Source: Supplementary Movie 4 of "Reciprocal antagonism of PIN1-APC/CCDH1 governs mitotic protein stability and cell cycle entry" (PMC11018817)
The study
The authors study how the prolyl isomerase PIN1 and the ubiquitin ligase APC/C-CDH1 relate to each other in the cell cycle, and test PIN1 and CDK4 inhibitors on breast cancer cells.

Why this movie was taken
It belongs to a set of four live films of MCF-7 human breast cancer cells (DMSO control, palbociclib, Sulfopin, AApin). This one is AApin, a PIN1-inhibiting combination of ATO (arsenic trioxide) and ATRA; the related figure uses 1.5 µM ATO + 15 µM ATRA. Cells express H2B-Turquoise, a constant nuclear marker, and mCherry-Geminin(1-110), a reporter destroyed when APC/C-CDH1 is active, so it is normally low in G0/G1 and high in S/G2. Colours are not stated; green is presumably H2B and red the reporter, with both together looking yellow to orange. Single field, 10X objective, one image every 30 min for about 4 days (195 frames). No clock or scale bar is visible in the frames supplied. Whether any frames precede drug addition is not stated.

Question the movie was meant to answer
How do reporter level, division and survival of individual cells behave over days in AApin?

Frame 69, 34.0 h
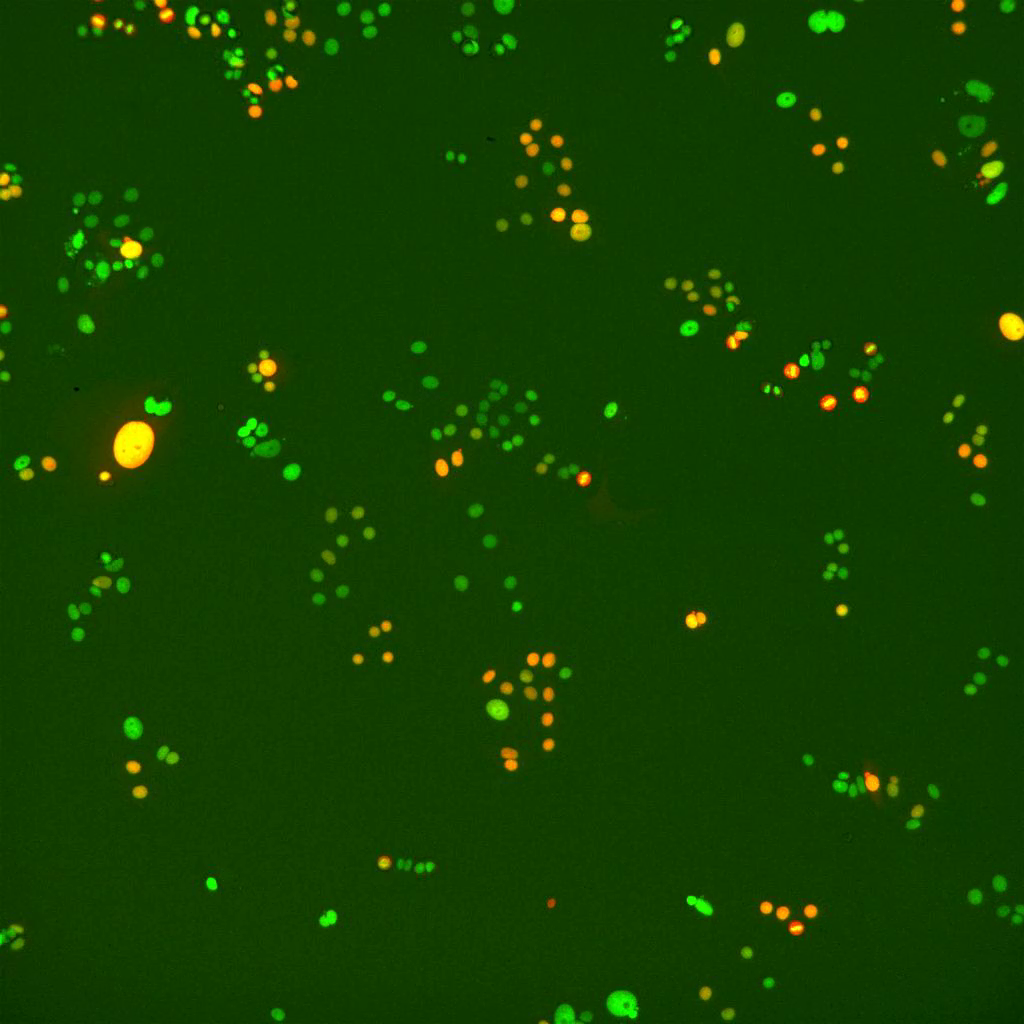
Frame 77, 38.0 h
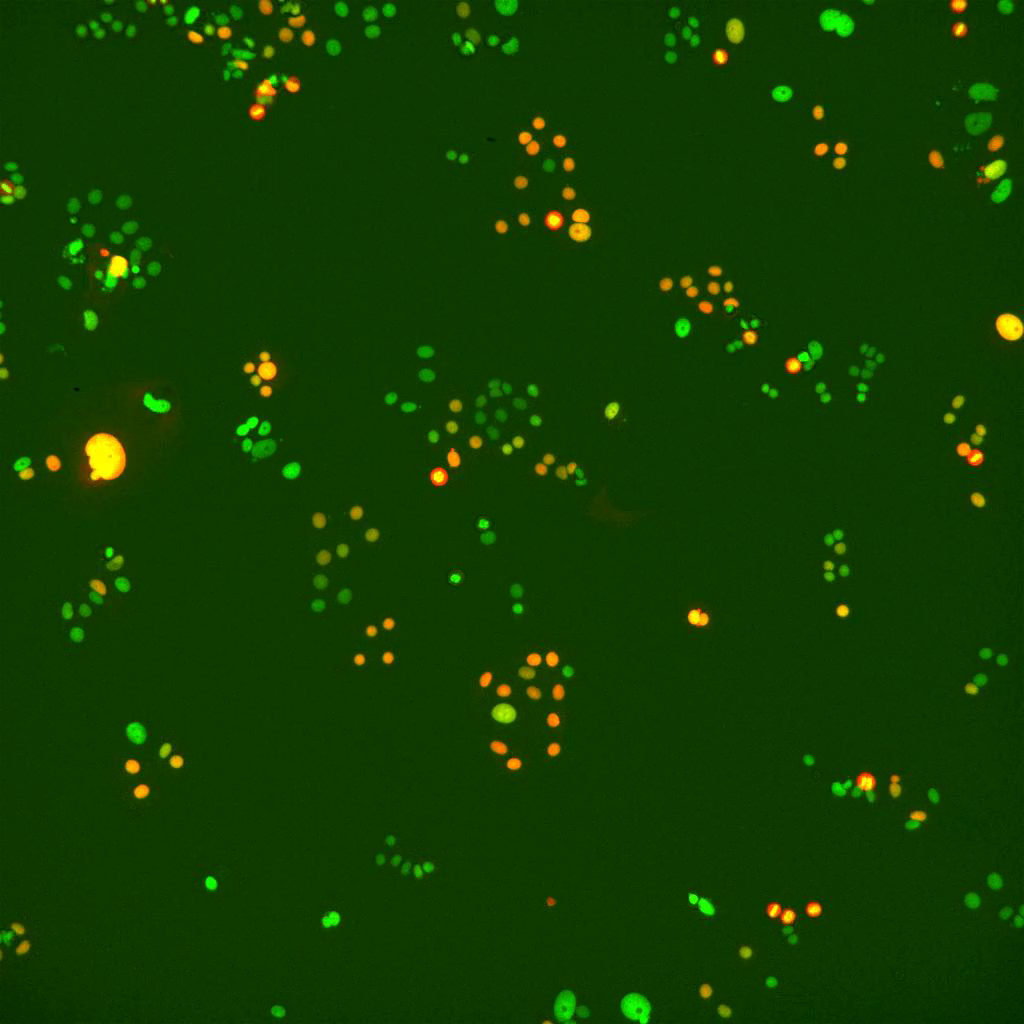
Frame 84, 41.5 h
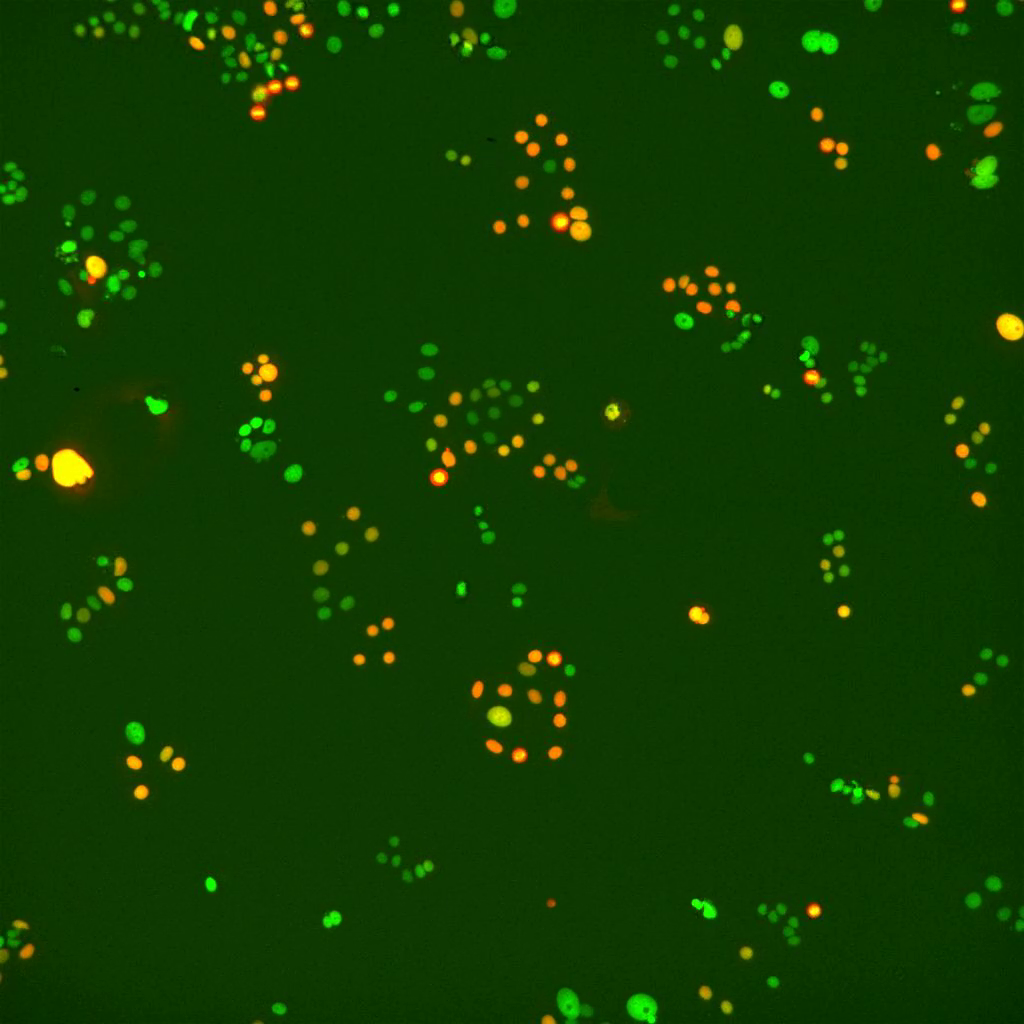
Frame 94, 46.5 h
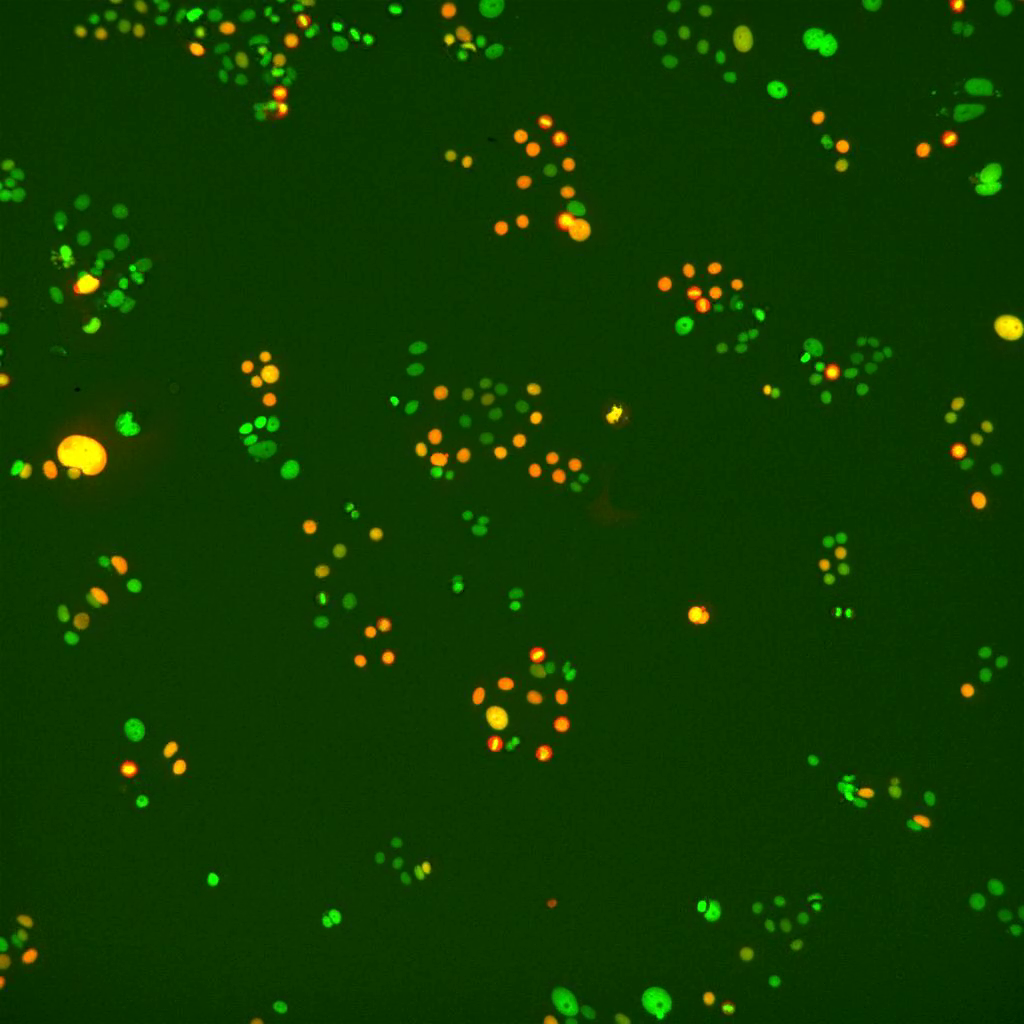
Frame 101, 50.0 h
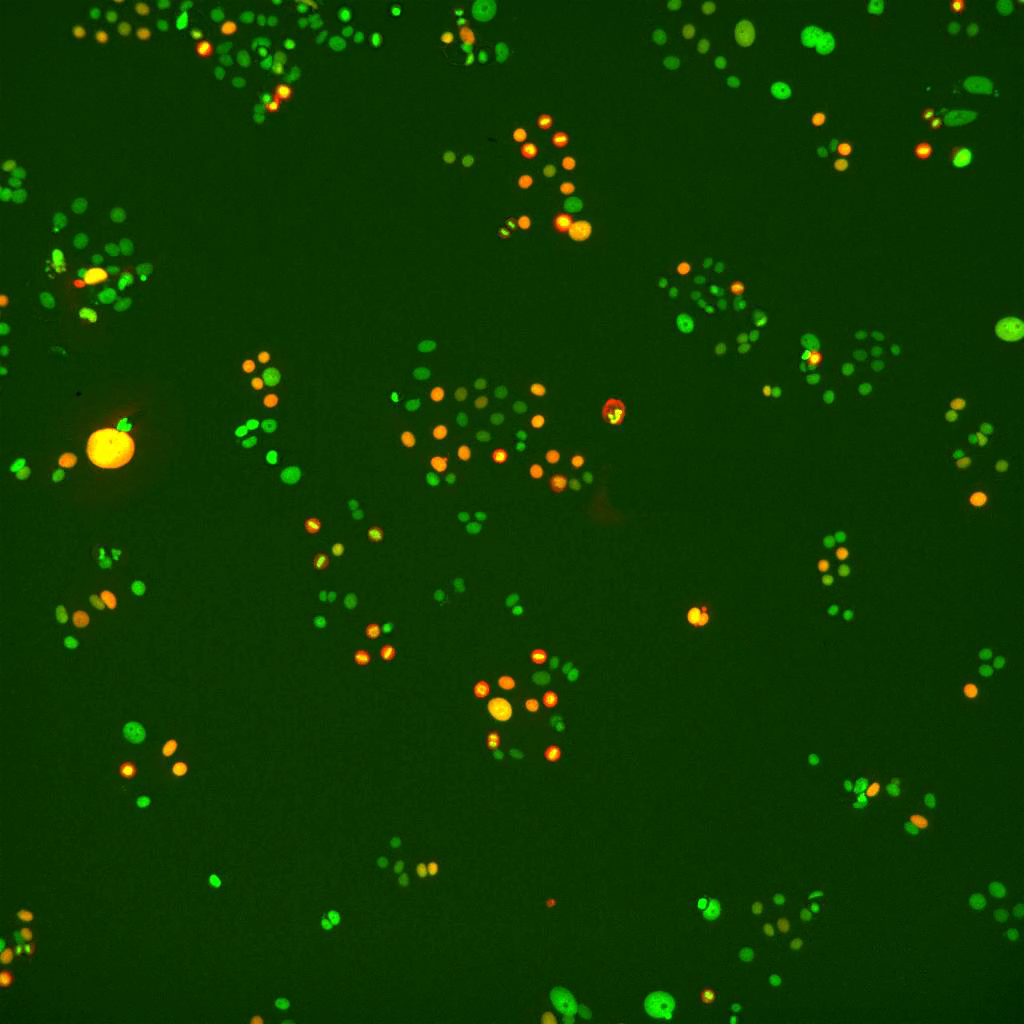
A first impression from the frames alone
A wave of prolonged mitosis precedes the low-reporter state. From about 8 h after the probable addition, cells hold Geminin around condensed chromatin for hours, some for about 20 h, and many then leave with lobed, scattered or unseparated chromatin. The notes find this rare in the DMSO film and uncommon in Sulfopin. Loss of PIN1's restraint on APC/C-CDH1 predicts low reporter, not arrested mitosis with high reporter, so AApin probably acts through a second route, such as arsenic on microtubules. It warns against reading the final low-Geminin fraction as PIN1 inhibition alone.

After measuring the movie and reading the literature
Arsenic-retinoid drug mix slows cells in metaphase
In one film of breast cancer cells given arsenic trioxide plus retinoic acid, 64 of 91 mitoses at 8 to 30 hours after the drug lasted two hours or more, against 7 of 169 in the untreated film and 26 of 180 with the selective PIN1 blocker Sulfopin; the cause was not tested.

The tests that would settle the cause come first because they are absent: no film has ATO alone, ATRA alone, PIN1-null cells in AApin, Sulfopin matched for target engagement, or a spindle label. What follows is a solid observation with an inferred cause.

The observation holds. Drug very probably enters at frame 51, where the background jumps in all four films and where Fig. 5c puts time zero. In the day before, 3 of 67 mitoses in this field last 2 h or more. Within 8 h after, 9 of 24 do, and for onsets at frames 67-110, 64 of 91. The same window gives 7 of 169 in DMSO, 5 of 51 in palbociclib and 26 of 180 in Sulfopin. Cells in mitosis at once rise from about 3 to 22 per frame and fall again. Trimming corpses leaves medians of 3.5 and 2.0 h.

Among 25 long AApin strips about 17 show a metaphase plate, and about 9 die with reporter still high. Shorter delays, 2-6 h, mostly end in two daughters, about 10 of 14. Arrests of 20 h are rare: 1 of 7 tracks of 16 h or more; four others are plates of 8-12 h followed by corpses.

The interpretation is partly supported. A second route through arsenic is plausible: arsenic-induced mitotic arrest is long known, and Sulfopin does much less. Against it, Sulfopin still exceeds DMSO, and its share of mitoses over 2 h grows to 12 of 45 at frames 131-160; ATO's growth effect is weaker without PIN1. High Geminin in metaphase does not contradict the CDH1 model, since CDH1 is off until exit. Microtubule damage is untested.

Whether long mitosis feeds the low-reporter state is open. Before frame 95, nuclei regain reporter equally after long and short mitoses (18 of 34, 9 of 17). Later it is 0 of 42 against 8 of 45, yet even the shortest late mitoses rarely return (2 of 21).

The paper already says that both PIN1 inhibitors give 'an extended G2/M phase and cell death in some cells' before G0/G1 arrest, and pools S/G2/M length, where Sulfopin is the longer. The modest addition is the separate timing of mitosis and its contrast between the two drugs, in one field each. Interphase length was not measured, so I do not claim where Sulfopin's extra time is spent.

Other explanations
1. PIN1 inhibition itself delays mitosis, more strongly with AApin because of dose or target engagement (28%). For: the Sulfopin tail above, and the authors assign extended G2/M to both drugs. Against: >=2 h is 70% v 14%, >=4 h 38% v 2% (frames 67-110), and mitotic/reporter-positive moves in opposite directions. Not excluded.
2. ATRA, or only the combination (10%). No single-agent film. Untested.
3. Imaging, medium change or field artefact (2%). The same jump occurs in DMSO, where mitosis stays at 0.5 h. With one field per drug, a field effect is not formally excluded; the same field's first 25 h (3 of 67) argues against it.
4. Corpses read as mitoses: true for the longest AApin tails and for most long Sulfopin tracks (3 of 14 strips >=4 h show a plate), but trimming leaves AApin medians at 3.5 and 2.0 h.
5. Long mitosis causes the later low-reporter state. Test in a check, nuclei regaining reporter within 24 h. Mitoses ending before frame 95: 18 of 34 after >2 h, 9 of 17 after <=2 h (no difference; >3.5 h 3 of 9). Ending at frame 95 or later: 0 of 42 after >2 h, 8 of 45 after <=2 h. The late result favours a contribution; the early one does not, and late mitoses <=1 h also rarely re-enter (2 of 21). Follow-up was under 24 h for part of them, and sister nuclei are not independent. Left open.

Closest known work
Nearest opened: PMC5492438 (passages), arsenic trioxide induces mitotic arrest with raised phospho-H3 in HeLa, citing earlier reports from 2002-2003; same kind of arrest, but no ATRA, no Geminin reporter, no live durations.
PMC6745614 (opened, passages): ATO G2/M arrest and more mitotic cells in MCF-7; same cell line, 11 uM and fixed or flow assays.
PMC11018817 (source, opened): extended G2/M then G0/G1 arrest for both inhibitors.
PMC6085299 (opened, passages): ATO binds and degrades PIN1, growth effect weaker in PIN1 KO; no mitotic arrest in passages returned.
PMC3149067 (opened, passages): long metaphase ends in chromosome scattering, then death or exit; other causes.
PMC1570045 (not opened; listing): exit from arsenite-induced mitotic arrest is p53 dependent.
Left as new: measured mitotic durations for 1.5 uM ATO + 15 uM ATRA in MCF-7, and their contrast with Sulfopin in the companion film.

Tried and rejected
A first detector returned no output and was replaced. Imaging or medium change as cause: rejected from DMSO. General 20 h arrest: rejected (1 of 7 tracks >=16 h). Long Sulfopin tracks as metaphase hold: only 3 of 14 strips show a plate. Mitotic length as the main cause of later arrest: mixed (early no difference, late 0 of 42 v 8 of 45), left open. My earlier statement that Sulfopin prolongs interphase is withdrawn as measured, because no interphase length was tracked. Error sources: several DMSO tracks >=2 h are joined successive divisions, tracks break in crowded places, one AApin strip followed a giant bright cell, daughters linked by proximity, reporter saturates in display, one field per drug, eye scores not blind.

